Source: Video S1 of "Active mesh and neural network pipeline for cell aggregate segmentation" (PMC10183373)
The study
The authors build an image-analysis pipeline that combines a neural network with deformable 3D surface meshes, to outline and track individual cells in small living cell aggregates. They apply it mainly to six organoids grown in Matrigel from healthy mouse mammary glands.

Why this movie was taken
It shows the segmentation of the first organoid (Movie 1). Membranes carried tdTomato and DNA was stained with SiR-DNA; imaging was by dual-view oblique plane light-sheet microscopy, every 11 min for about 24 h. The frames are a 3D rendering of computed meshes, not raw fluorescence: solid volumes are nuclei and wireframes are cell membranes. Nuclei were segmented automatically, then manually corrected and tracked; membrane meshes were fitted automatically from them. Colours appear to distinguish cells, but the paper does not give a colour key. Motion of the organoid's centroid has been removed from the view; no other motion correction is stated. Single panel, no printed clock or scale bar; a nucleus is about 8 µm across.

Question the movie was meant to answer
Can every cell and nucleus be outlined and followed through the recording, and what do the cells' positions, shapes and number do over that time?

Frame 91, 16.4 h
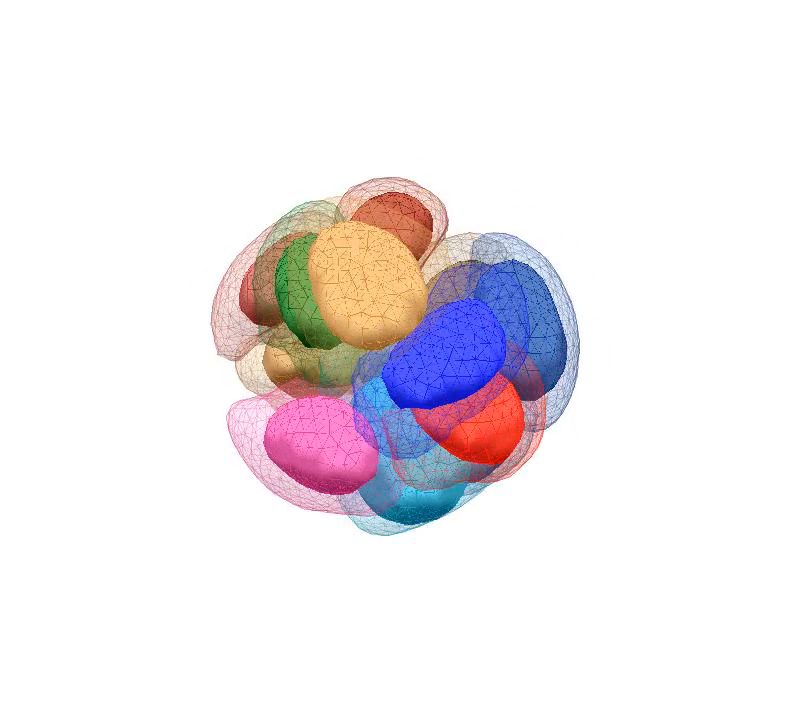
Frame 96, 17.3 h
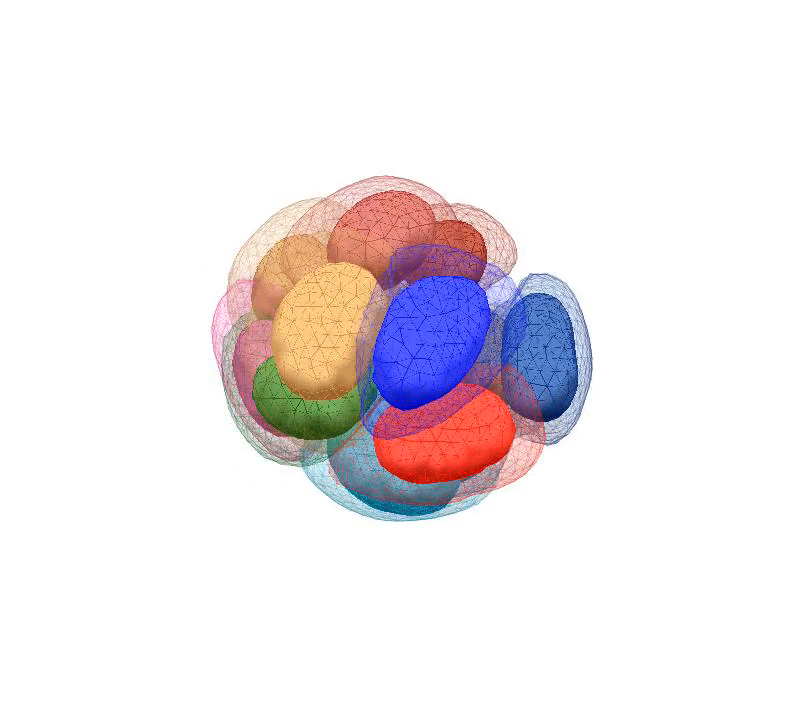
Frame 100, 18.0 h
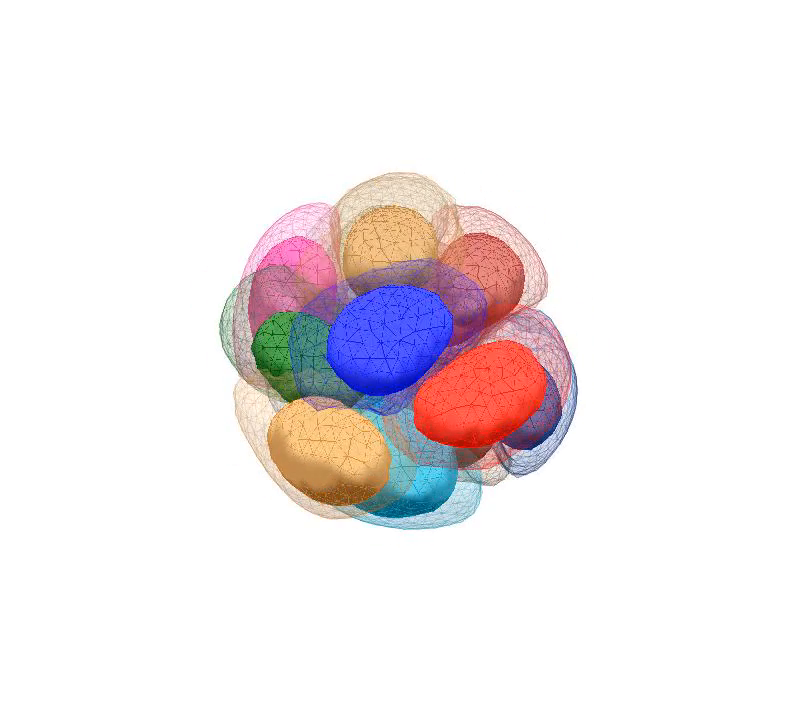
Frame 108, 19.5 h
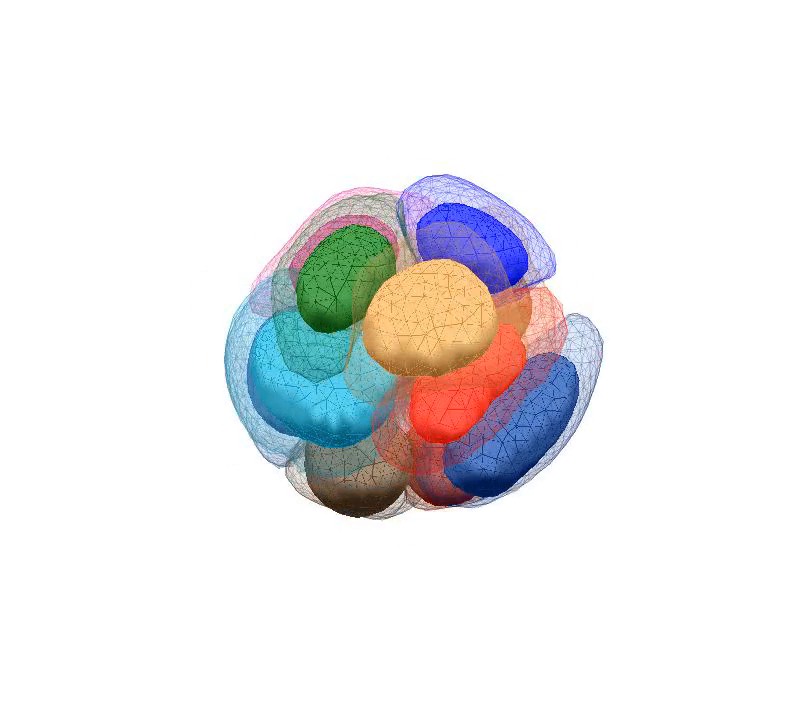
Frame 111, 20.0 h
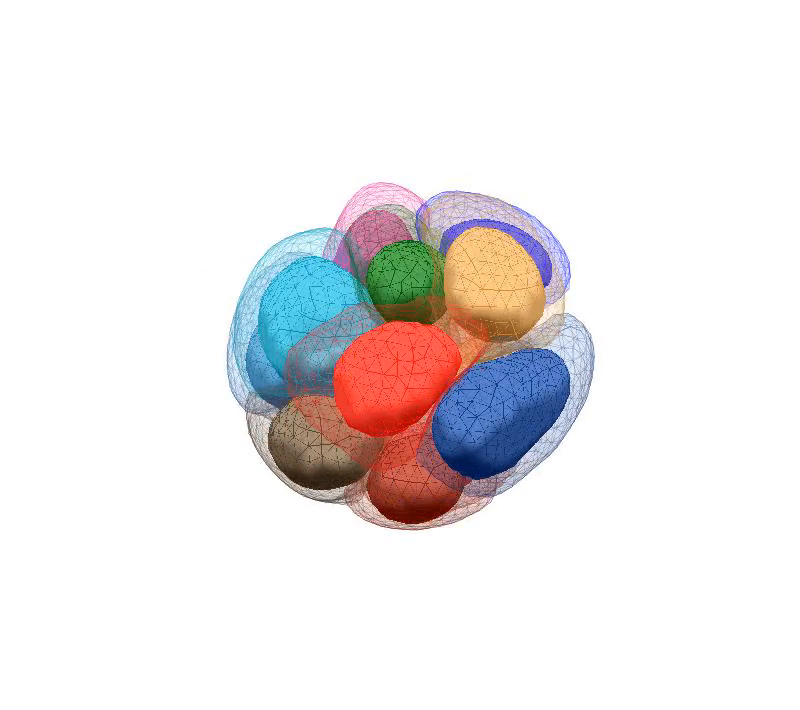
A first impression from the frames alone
Cells stay motile while shared rotation is weak: motion switches from rigid turning to internal shear. Seen: at 16.4-18.2 h the organoid barely turns as a whole, yet the tan-coded nucleus travels about 9-10 µm in 44 min over the green-coded cell and the red-coded cell moves the opposite way past its medium-blue neighbour. In the early fast phase one near-rigid turn explained most motion. Inference: total cell activity may stay fairly constant while being split between solid-body rotation and neighbour exchange, so a slow organoid is misaligned rather than inactive.

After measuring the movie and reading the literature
Cells keep shuffling while the organoid reverses spin
In one 13-cell mouse mammary organoid, the pause in whole-body turning at about 16-18 h is a near-reversal of its spin, and the visible cells go on sliding past one another at about their usual rate meanwhile.

A small mammary organoid in gel can spin as a whole while its cells also slide past each other. The first reader saw, at 16-18 h, sliding without spin, and proposed that a fixed amount of crawling is shared between the two. The observation holds; the budget idea mostly does not. Contact turnover and full 3D tracks, which a firm test needs, could not be measured.

I tracked near-face nuclei by colour and fitted one rotation to pooled frame pairs. In frames 91-102 shared rotation fell to 3.2° per 11 min frame (CI 1.5-6.8) from 16.2° in the early fast phase, and residual (1.52 µm) was nearly all of the motion (1.54 µm). Tan moved 9.3 µm in 44 min past green; red moved about 4.9 µm up and right in the later half. In co-rotating Video S7 the fit finds almost no rotation, yet cyan and magenta visibly part.

"Switches" is wrong. Sliding was already present during fast rotation: residual was 1.33 µm per frame in the slowest third and 1.35 in the fastest, while total rose from 1.45 to 2.25. Movies 4 and 6 behave alike. Counting separate windows, 16 of 33 slow ones exceed the typical fast residual, which is chance. So residual is a larger share when slow, as the reader's test asks, but only because rotation falls. A synthetic test shows the sphere model inflates fast residual by about 8% at this size, too little to hide a full trade-off.

Evidence against independence: S7 motion is slightly higher when Movie 1 turns slowly (1.11 vs 0.96), longer-lag S1 residuals lean the same way, S1 and S7 residuals do not covary, and Movie 4's co-rotating view leans the other way (10.1 slow, 11.4 fast px); Movie 6's is flat. A mismatched control pair correlated too, so those p-values are weak.

The rotation vector shows what the lull is. Front cells travel down before it and up after; axes just before and after lie 158° apart (CI 126-175; 131° with longer blocks). This is one near-reversal in one organoid. Slow moments go with axis turns in the other two, without a full reversal, and partly by geometry.

The paper shows the motion in Video S7 and pools speeds in Fig 7A; Fig 6 shows no motion. What I read does not analyse rotation. Fluctuating rotation with random axis reorientation is reported in PMC10039078, so this is a new case of a known kind. What is left is the slow-fast comparison in 3 organoids and the sliding through 1 reversal. Misaligned crawling as the cause is untested.

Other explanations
1. First reader's trade-off (constant total activity split between turning and shear): about 15%. FOR: S7 total motion, an independent view of Movie 1's residual, is 1.11 µm/frame in the slow third and 0.96 in the fast (rho -0.33, p=0.04 sliding; p=0.13 in separate bins); S1 lag-2 and lag-4 residuals also correlate negatively with speed. AGAINST: total motion rises about 55% in fast phases; residual flat in 3 of 3 organoids; co-rotating mmc10 gives 10.1 px slow and 11.4 px fast (rho 0.22, p=0.07), mmc12 14.7 and 14.8 (rho -0.06); pair-angle correlations -0.02 to -0.36, none significant. A mismatched pair (mmc10 against Movie 6's speed) gave rho 0.48 with p=0.00, so these sliding-window p-values are not reliable.
2. Residual mostly segmentation, occlusion or mesh noise, trivially constant: about 12%. AGAINST: S7 total falls to about 0.55-0.6 µm/frame near the end (a check plot), below the 1.3-1.5 residual; sliding accumulates to 9 µm and cyan and magenta separate in S7. FOR: noise in fast, heavily occluded S1 frames was not measured separately.
3. Parallax of a rotating sphere mistaken for shear: about 5%. AGAINST: the fit has all three axes; the synthetic test recovers 3-20° rotations with little false residual; S7 shows rearrangement with rotation removed.
4. Swap of the two tan cells: about 3%; tracker break at frames 96/97, but by eye they stay separate, and it cannot explain red or magenta.

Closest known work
PMC10039078 (opened; passages, not all), the nearest. Same: 3D nuclear tracking of spheroids, global rotation with significant fluctuations, residual velocity after subtracting the best rotation, angular speed and rotational order over time, an axis commonly stable but undergoing random reorientations. Different: focused on a velocity wave during stable rotation; the passages read do not compare residual speed in slow and fast periods or follow cells through a reversal. What is left as new: that comparison in 3 mammary organoids, and sliding during 1 near-reversal. Their wave field may contribute to the residual here; untested.
PMC7373425 (opened by word search only): mouse mammary acini by light sheet; nothing on rotation returned.
PMC4686989 (abstract from search only): model of coherent rotation by polarity-velocity alignment under confinement.
From memory, unchecked leads: coherent angular motion in breast acini; drifting rotation axes in pancreas spheres.

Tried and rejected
Single-frame fits too noisy (S7 floor about 5°/frame), so 6-frame pooled fits were used. Sphere radius 105-135 px did not change the lag-1 conclusion. S1 lag-4 fits have only 1 usable fit in the window, so not used for the main claim. The frame-difference trace shows no repeated frame. A first segmentation run returned nothing and was rewritten. The generic tracker on S7 is poor (1.9 pairs/frame) and gave rho +0.39 between its own speed and residual; not used. Two folders of unknown origin (other6, other7) were processed in a check and ignored. Contact gain/loss not measured; the cyan-magenta separation is by eye. S1 and S7 residuals do not covary (rho about 0): they show different faces, but this also fails to cross-validate the time course of the residual.

